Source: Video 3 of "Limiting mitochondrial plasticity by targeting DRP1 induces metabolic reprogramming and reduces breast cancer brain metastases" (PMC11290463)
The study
The authors compare HER2+ human breast cancer cells (HCC1954 and SKBR3 parental lines) with latent brain metastatic ("Lat") cells isolated from them by selection in mice, and examine how each handles fatty acids and what role mitochondria play.

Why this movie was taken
It follows cultured HCC1954 parental (Pa) cells given the fluorescent fatty acid BODIPY-558/568-C12 directly in the medium (2 µM in the legend; the methods say 1 µM), without astrocytes. A companion movie shows Lat cells. The identification as Pa rests on file order and the legends; no label in the frames names the cells. Single panel, IncuCyte time-lapse: bright field (grey) shows the cells, red is BODIPY-C12. The printed clock runs from 0 to 2 days; 98 frames suggest about 30 min per frame. Scale bar 200 µm; field 0.56 x 0.45 mm.

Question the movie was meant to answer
Do parental cells take up the labelled fatty acid, and how do the cells fare over two days in its presence?

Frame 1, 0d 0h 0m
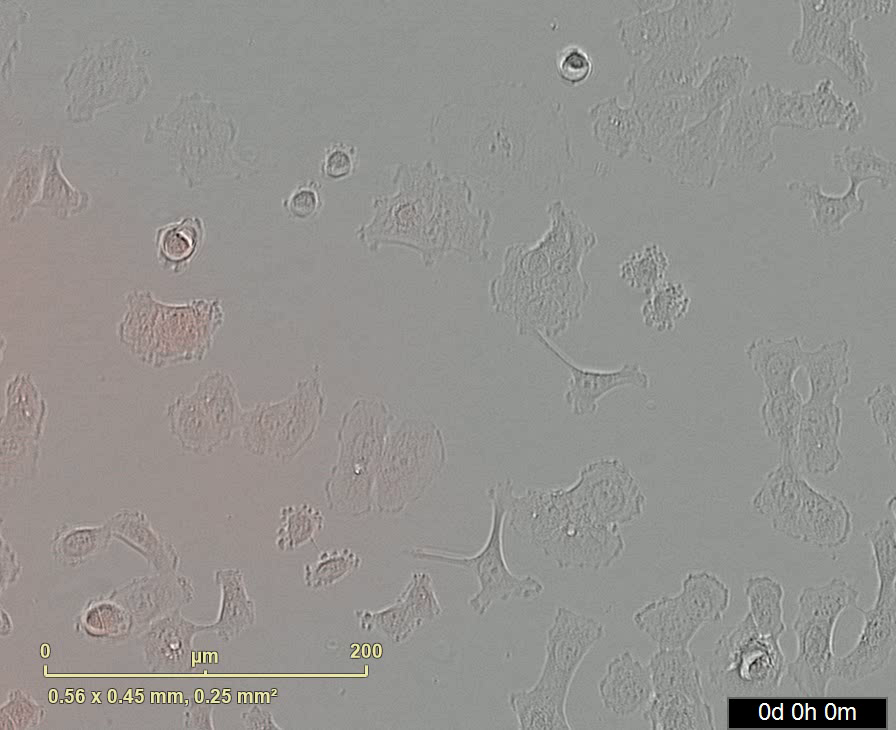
These are probably parental HCC1954 cells, HER2-driven breast epithelial cancer cells growing on plastic with labelled fatty acid in their medium and no astrocytes to supply it. Cells generally take up a 12-carbon BODIPY fatty acid across the plasma membrane, helped by carriers such as CD36 and FATPs. Acyl-CoA synthetases then trap it as acyl-CoA, which can be built into membrane lipids, stored as triglyceride in lipid droplets, or sent to mitochondria. HER2-driven cells typically make much of their own fat, so the experiment asks whether parental cells also import it, and whether they tolerate the load over two days.

At the start the culture is sparse and mostly healthy. Flat cells with ruffled edges and visible nuclei sit in small islands with open space to grow into, while a few spindly cells extend long, thin processes. Several cells are round and refractile, either dividing, loosely attached or dying, and a few small ones are ringed with blebs, which suggests stress or incomplete spreading.

BODIPY-C12 is faint and diffuse, slightly stronger in some cells on one side, where the background is also raised, so this cannot be read as a difference in uptake. No cell yet shows clear bright droplets, so substantial storage is not evident.

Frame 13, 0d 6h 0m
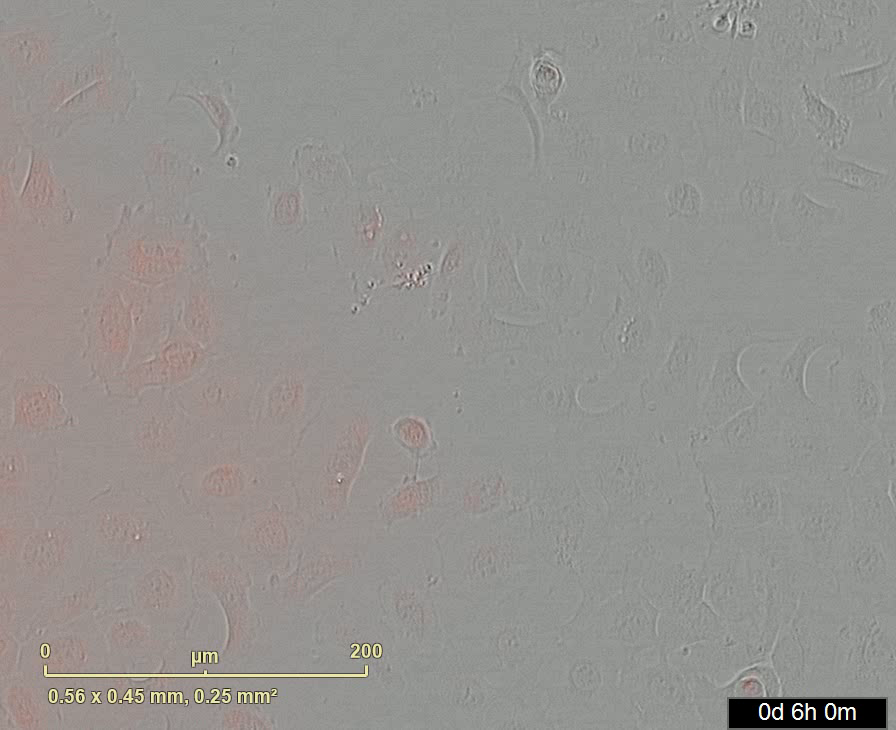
The cells spread over the plastic within about the first hour, then mostly hold that flattened shape. Actin-driven lamellipodia and new integrin adhesions are the probable cause, consistent with recovery from recent plating or handling. The blebbed cells and two small round cells flatten early, so their shape mainly reflected incomplete spreading. Another round cell stays rounded until 4.5 h, then spreads by 6 h, showing it was viable.

BODIPY-C12 now stands out above background in many cell bodies, with much of the change present by 1–2 h, supporting uptake of the free fatty acid without astrocytes. Its diffuse, central distribution probably reflects probe in ER and other membranes, where acyl-CoAs are esterified, although the thicker cell centre also adds signal. Distinct droplets are still not convincing, and the uneven background still prevents comparison across the culture.

At least one cell divides at normal speed: a smooth sphere appears at 4.5 h, is two adjoining cells at 5 h, and by 6 h one has flattened, with a thin strand, probably the remaining bridge, between them. Beaded fragments suggest isolated death, without widespread toxicity.

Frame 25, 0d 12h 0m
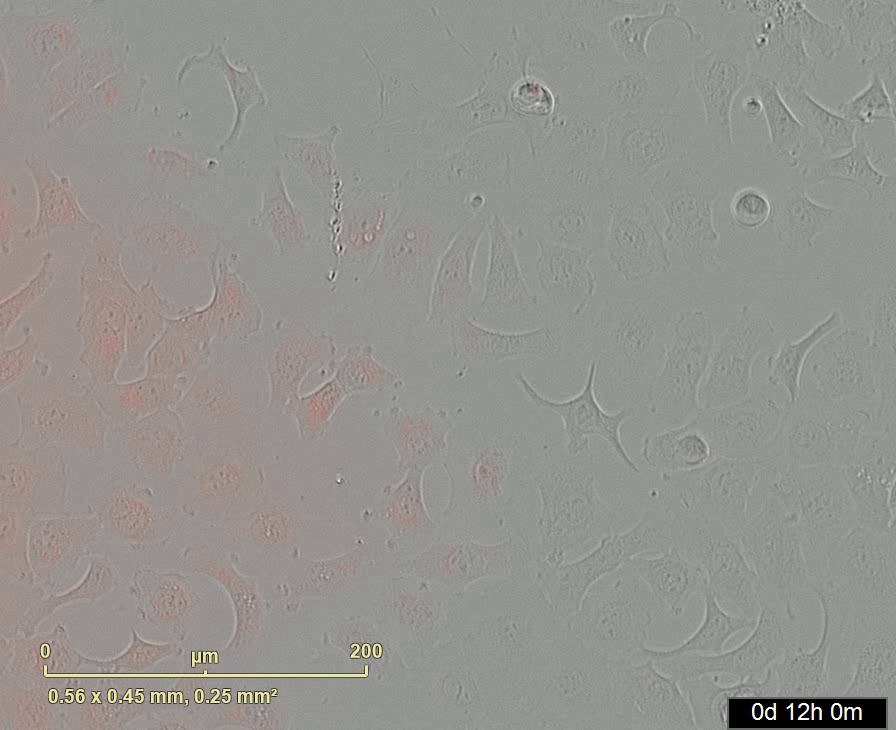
The cells keep dividing and migrating with the fatty acid on board, so the load is not visibly blocking the cell cycle. Beside the main island, a cell rounds by 7.5 h, is lobed and blebbing at 8 h, is two touching round cells by 8.5 h, and the daughters re-spread by 9.5 h, as expected when cortical tension relaxes after cytokinesis and adhesions rebuild. A second cell rounds by 8.5 h and becomes a pair at 10 h, and at least one daughter is flattening at 12 h. Another has just rounded, but its fate is unknown.

Neighbouring cells pull apart into spindly and star shapes with smooth concave edges, probably actomyosin tension between remaining adhesions.

BODIPY-C12 persists in cell bodies, more patchily near some nuclei, consistent with ER or early lipid storage, though clear droplets are still scarce. One daughter is brighter than its sister; unequal inheritance is possible, but it also stays more compact and so thicker. The beaded fragments drift as loose debris, so they are weak evidence for a local death.

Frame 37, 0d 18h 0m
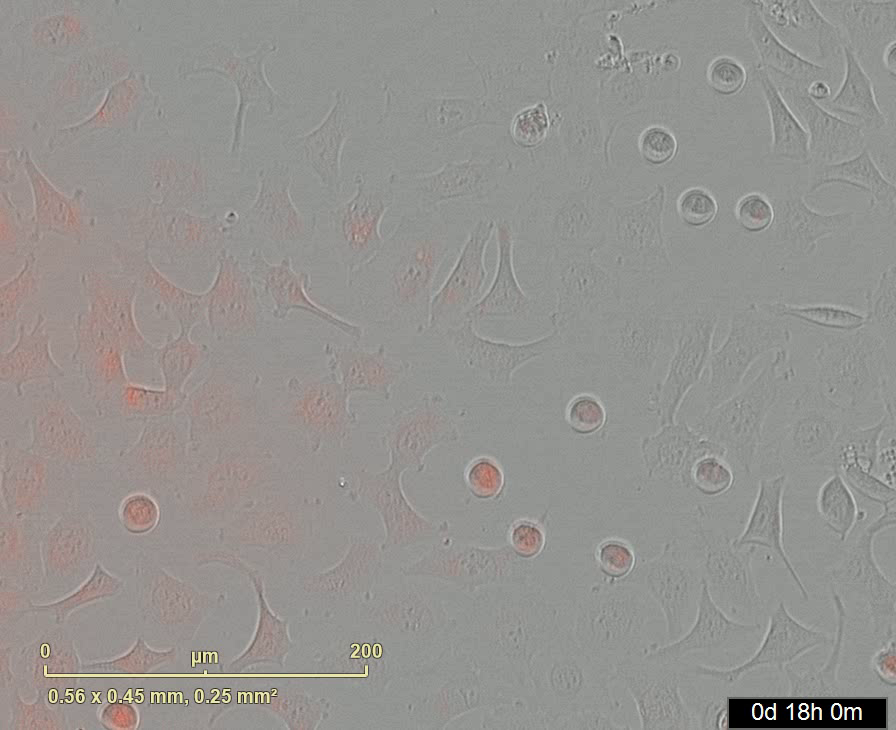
The parental cells are now entering a rounded state and failing to leave it, which looks like mitotic arrest. The cell that had just rounded at 12 h is still a smooth sphere at 18 h, undivided, and others that rounded from about 13.5 h also persist, so roughly a dozen have accumulated. Earlier divisions here finished rounding and splitting within about 0.5–1.5 h. An active spindle checkpoint would hold cells this way, but without a chromatin marker, stress-induced rounding before death is also possible. Imaging phototoxicity or lipid stress might cause it; strong illumination is known to prolong mitosis in other human cells (PMC10620154), and the movie cannot separate these. This revises the earlier view that the load is not blocking the cell cycle.

Death also begins outside the rounded group. A small attached, triangular cell at the upper edge draws in by 16 h and is a cluster of blebs by 16.5 h, without becoming a sphere, and a blebbed cell nearby turns granular and shrunken. Most neighbours stay flat and keep changing shape.

BODIPY-C12 looks strongest in several rounded cells, largely because rounding stacks labelled membranes into a thicker body, so extra uptake is not shown. A few flat cells hold intense patches beside the nucleus, possibly ER or early storage.

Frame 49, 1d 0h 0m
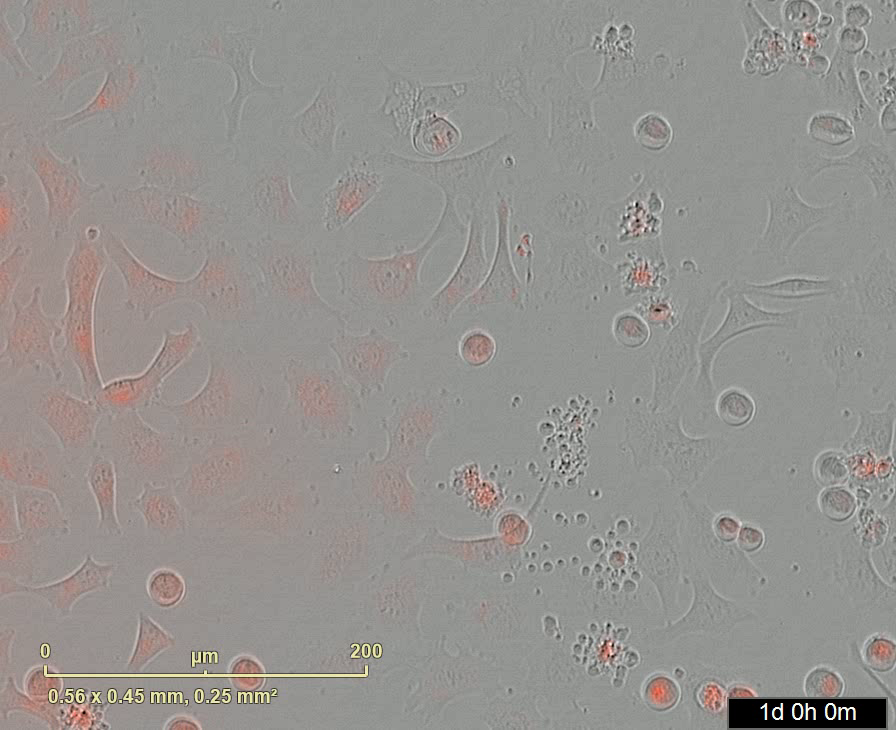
Many of the cells that rounded and stalled now die, in what looks like apoptosis. Several hold a smooth sphere for hours, then break into clusters of beads within about an hour, consistent with caspases activating ROCK, whose actomyosin contraction blebs the cell apart. At least two others split into paired round cells first: one pair stays round for a couple of hours before fragmenting, the other fragments within about an hour. Damage carried through a prolonged mitosis could explain this, but there is no DNA or caspase marker.

This qualifies the arrest reading. Two cells toward the main island round, divide and re-spread within a few hours, so division still works in part of the culture, while other cells remain round at 24 h.

BODIPY-C12 is bright in many fragments, probably concentrated by shrinkage. Weakly labelled cells die too, so visible lipid load does not clearly predict death, though uneven background limits comparison. Most flat cells survive, their probe still diffuse or perinuclear.

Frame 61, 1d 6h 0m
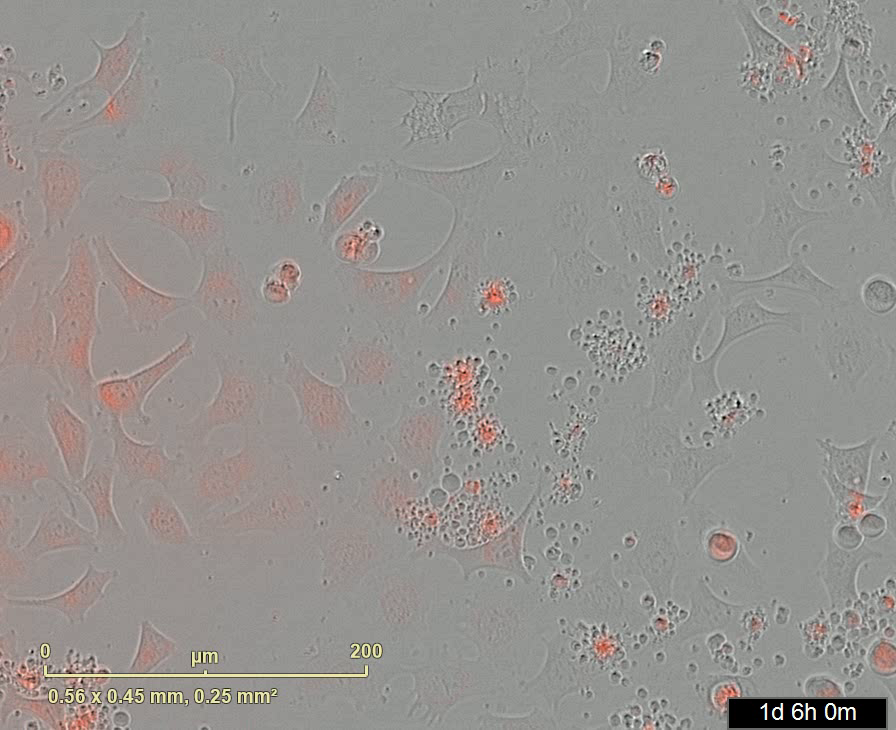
The backlog of rounded cells now clears, mostly by death, and few new cells round up to replace it. Several smooth spheres hold until about 27 h, then bleb and bead by 28–29 h. One slow sphere below the main island, round since 23.5 h, repeatedly shows a bar across its middle from about 25.5 h, probably a metaphase plate, and splits across that bar by 28 h. That favours a true mitotic stall, here of about 4 h, in at least this cell. Its two daughters stay round and touching, then both are blebbed fragments at 29.5 h.

Arrest is not the only route: one spindly, attached cell disappears between 27 and 28 h as a beaded cluster appears in its place, probably having died with little or no rounded phase. The touching pair present at 24 h merges into one round body by 26 h, possibly a failed cytokinesis or one cell overlapping or engulfing the other.

Apoptotic bodies persist, probably because culture lacks professional phagocytes, and a few pale, swollen vesicles suggest secondary necrosis. BODIPY-C12 is concentrated in many fragment cores, but faint in others. In some flat survivors it is still rising and gathering beside the nucleus, without distinct droplets.

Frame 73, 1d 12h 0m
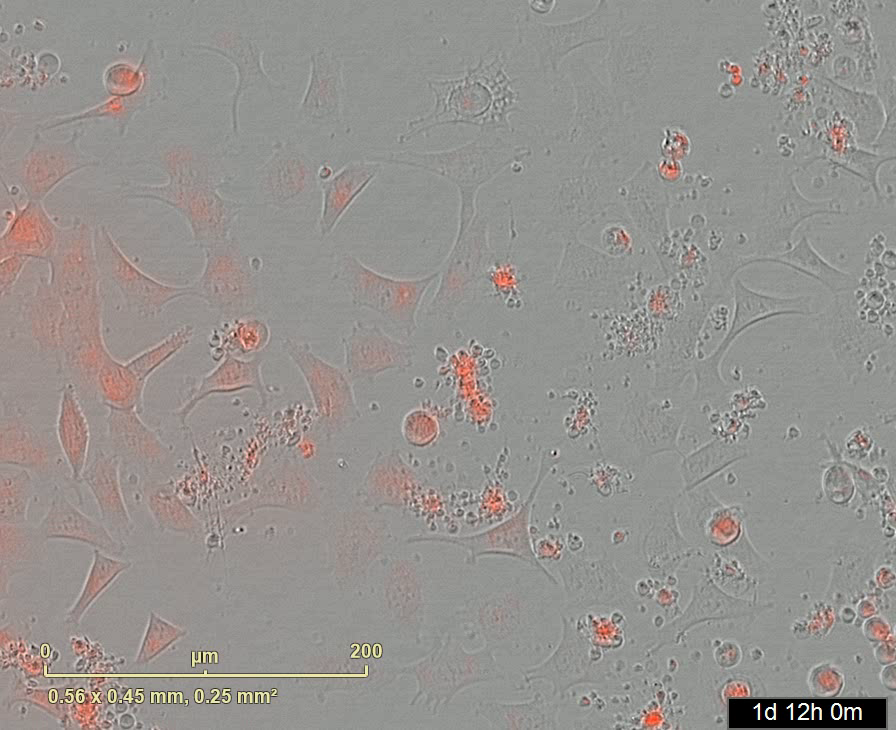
The culture keeps losing cells, and a few flat cells are entering the rounded state again, which qualifies my view that new rounding had nearly stopped. A touching pair, split from a sphere that had been round since 26.5 h, is intact at 30.5 h and both halves are blebbed by 31 h, so two-cell separation, probably division, does not ensure survival. A pale sphere at the field's edge, round since 29 h, is beaded by 33 h, again a wait of hours followed by quick collapse.

Three new spheres appear, by 34, 35 and 36 h; none has divided yet, too soon to call arrest. The second arises where a flat cell sat until 34 h and immediately looks brighter in BODIPY-C12, supporting thickness rather than sudden uptake.

The body formed by the merged pair, lying over a flat cell, blebs at its margin at 33 h and then settles there without breaking up, so it is not simply a corpse. A faintly labelled cell with a honeycomb of vacuoles slowly contracts around a large rounded centre that holds most of its label, possibly stress-induced vacuolation. Elsewhere, old corpses carry pale swollen vesicles around labelled cores, consistent with secondary necrosis. Many flat cells still remodel their edges, and some carry a brighter perinuclear patch of probe than at 30 h.

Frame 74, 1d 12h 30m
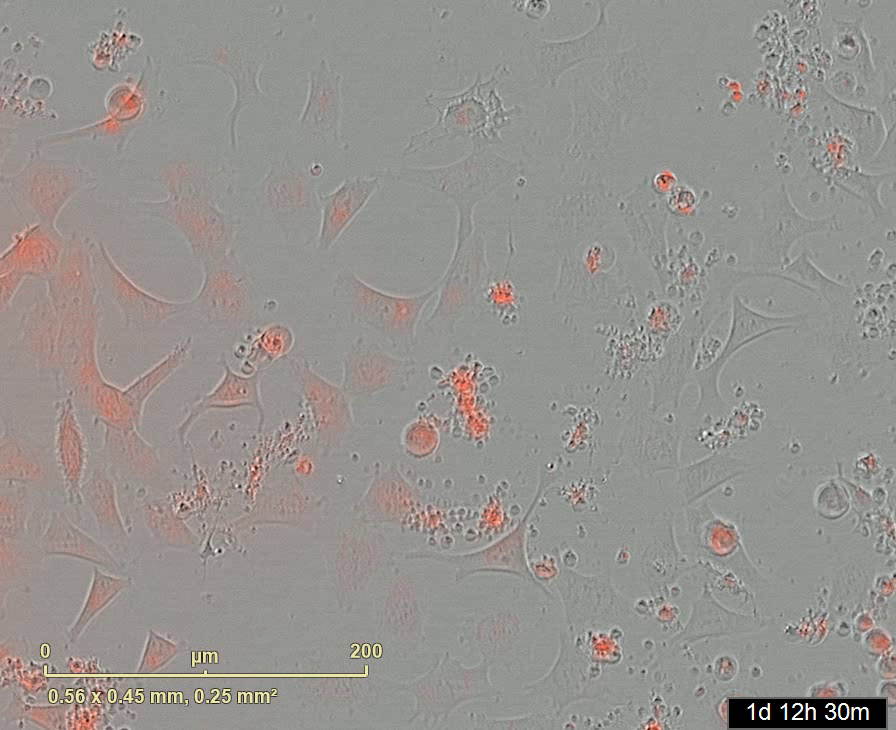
The culture is mostly waiting over this half hour, with no clear new division or death. The smooth sphere beside the long beaded corpse and another touching a spindly cell both stay whole and undivided. Half an hour is too short to tell a prolonged mitosis from stress rounding.

The honeycombed, faintly labelled cell keeps its ringed, rounded centre, with BODIPY-C12 confined inside it, while the vacuolated sheet around it narrows and leaves thin straight arms behind. That looks like cortical contraction pulling against the last adhesions, and so more like retraction than a collapsing vacuole. One spindle-shaped cell near the main island develops a jagged margin, possibly early retraction or renewed edge activity.

Apoptotic bodies shift and turn independently of the attached cells, and a cluster newly present near the upper edge of the culture probably drifted in, so it does not count as a local death. Surviving flat cells keep diffuse or perinuclear BODIPY-C12, with no evident change in it over so short a time.

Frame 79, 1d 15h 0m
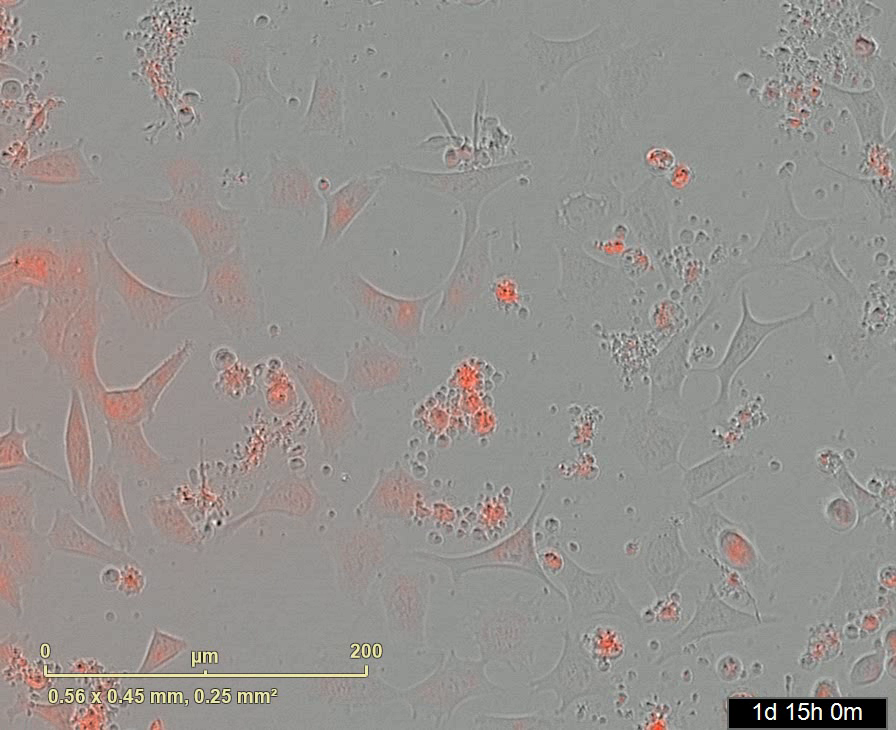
The culture is still losing cells, by two routes. The smooth sphere beside the long corpse holds until about 37.5 h, starts blebbing by 38 h and is a beaded cluster by 38.5 h, after only a few hours of rounding and with no division. Two attached cells, one in the central group and one in the sparse area below the main island, are still spread at 38.5 h but gone by 39 h, each with a beaded cluster at or beside its site. That supports apoptosis directly from the flat state, so stalled mitosis cannot explain every death. The sphere touching a spindly cell and that spindly cell are both gone by 37 h, with labelled beads in their place; both probably died, although a cluster had drifted close by.

The honeycombed cell collapses by 37.5–38 h, leaving vesicles and stiff retraction fibres, so its contraction was retraction before death. The spindle cell's margin alternates between jagged and smooth and the cell survives, so a jagged margin alone was not a commitment to death.

The round body lying on a flat cell toward the sparse lower edge flattens into an oval by 37 h, as if re-spreading or being taken into that cell. Other surviving cells keep diffuse or perinuclear BODIPY-C12, while the label in the new fragments reflects compaction, not new uptake.

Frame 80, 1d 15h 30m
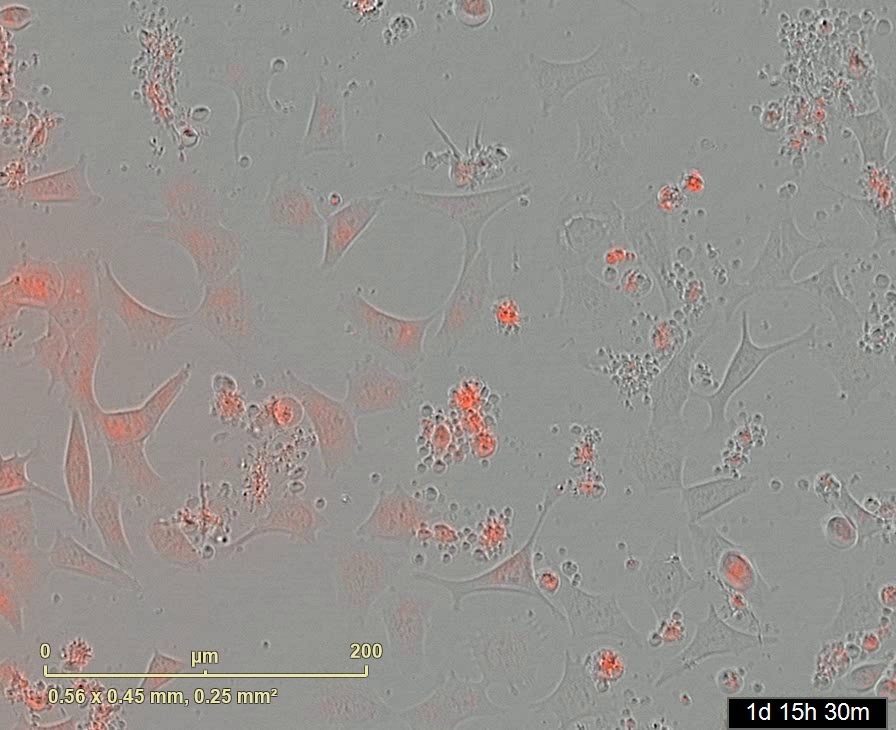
The attached cells hold steady over this half hour, with no clear new death or division, so losses are coming in separate events rather than as one synchronous collapse. The round body and fragments newly seen at the upper edge come into view as the whole field shifts, so they are not fresh rounding or death.

The change is mostly in dead material. Beside a flat survivor, a compact corpse with a granular cap now shows a clear rounded rim around its BODIPY-C12-labelled core. That could be a membrane swelling as it loses osmotic control in secondary necrosis, though a loose corpse turning over would look similar. The spiky remnant above the central group shows shorter retraction fibres, probably detaching or recoiling now that no living cortex maintains them. A labelled pair of corpses rotates, and another cluster drifts away.

Survivors keep diffuse or perinuclear probe without clear droplet growth, and one main-island cell shows a more jagged margin, which earlier proved a poor predictor of death.

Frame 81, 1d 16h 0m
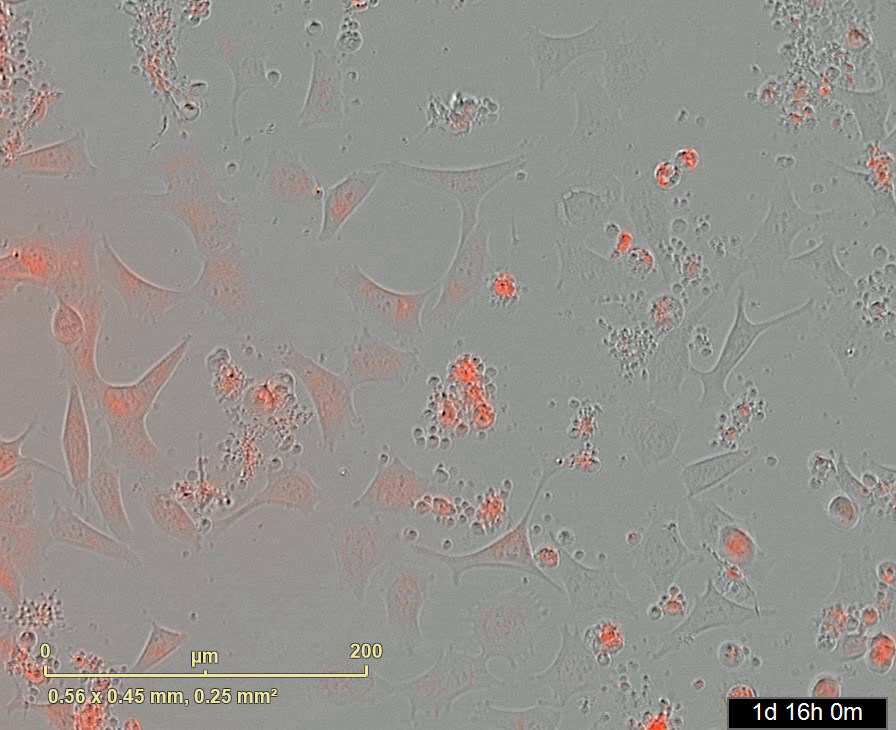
One main-island cell changes state over this half hour: the cell with the jagged margin pulls its spread body into a smooth oval, with thin tethers still running to its neighbours' side. Actomyosin contraction and loss of adhesions probably drive this, and the tethers are likely retraction fibres. It could be entering mitosis or retracting under stress. It has neither divided nor blebbed, so its fate is open, but the ragged edge did precede rounding here. Its BODIPY-C12 stays modest.

The corpse beside the flat survivor loses its neat rim. Its labelled core now sits in an irregular body with pale vesicles to one side, which fits a swollen membrane giving way in secondary necrosis, though the corpse may have rolled over. The spiky remnant has lost nearly all its retraction fibres, supporting detachment.

Other attached cells hold their shape, with diffuse or perinuclear probe and no clear new death. The labelled bodies appearing along the lower edge enter as the field shifts again, so they are not new losses.

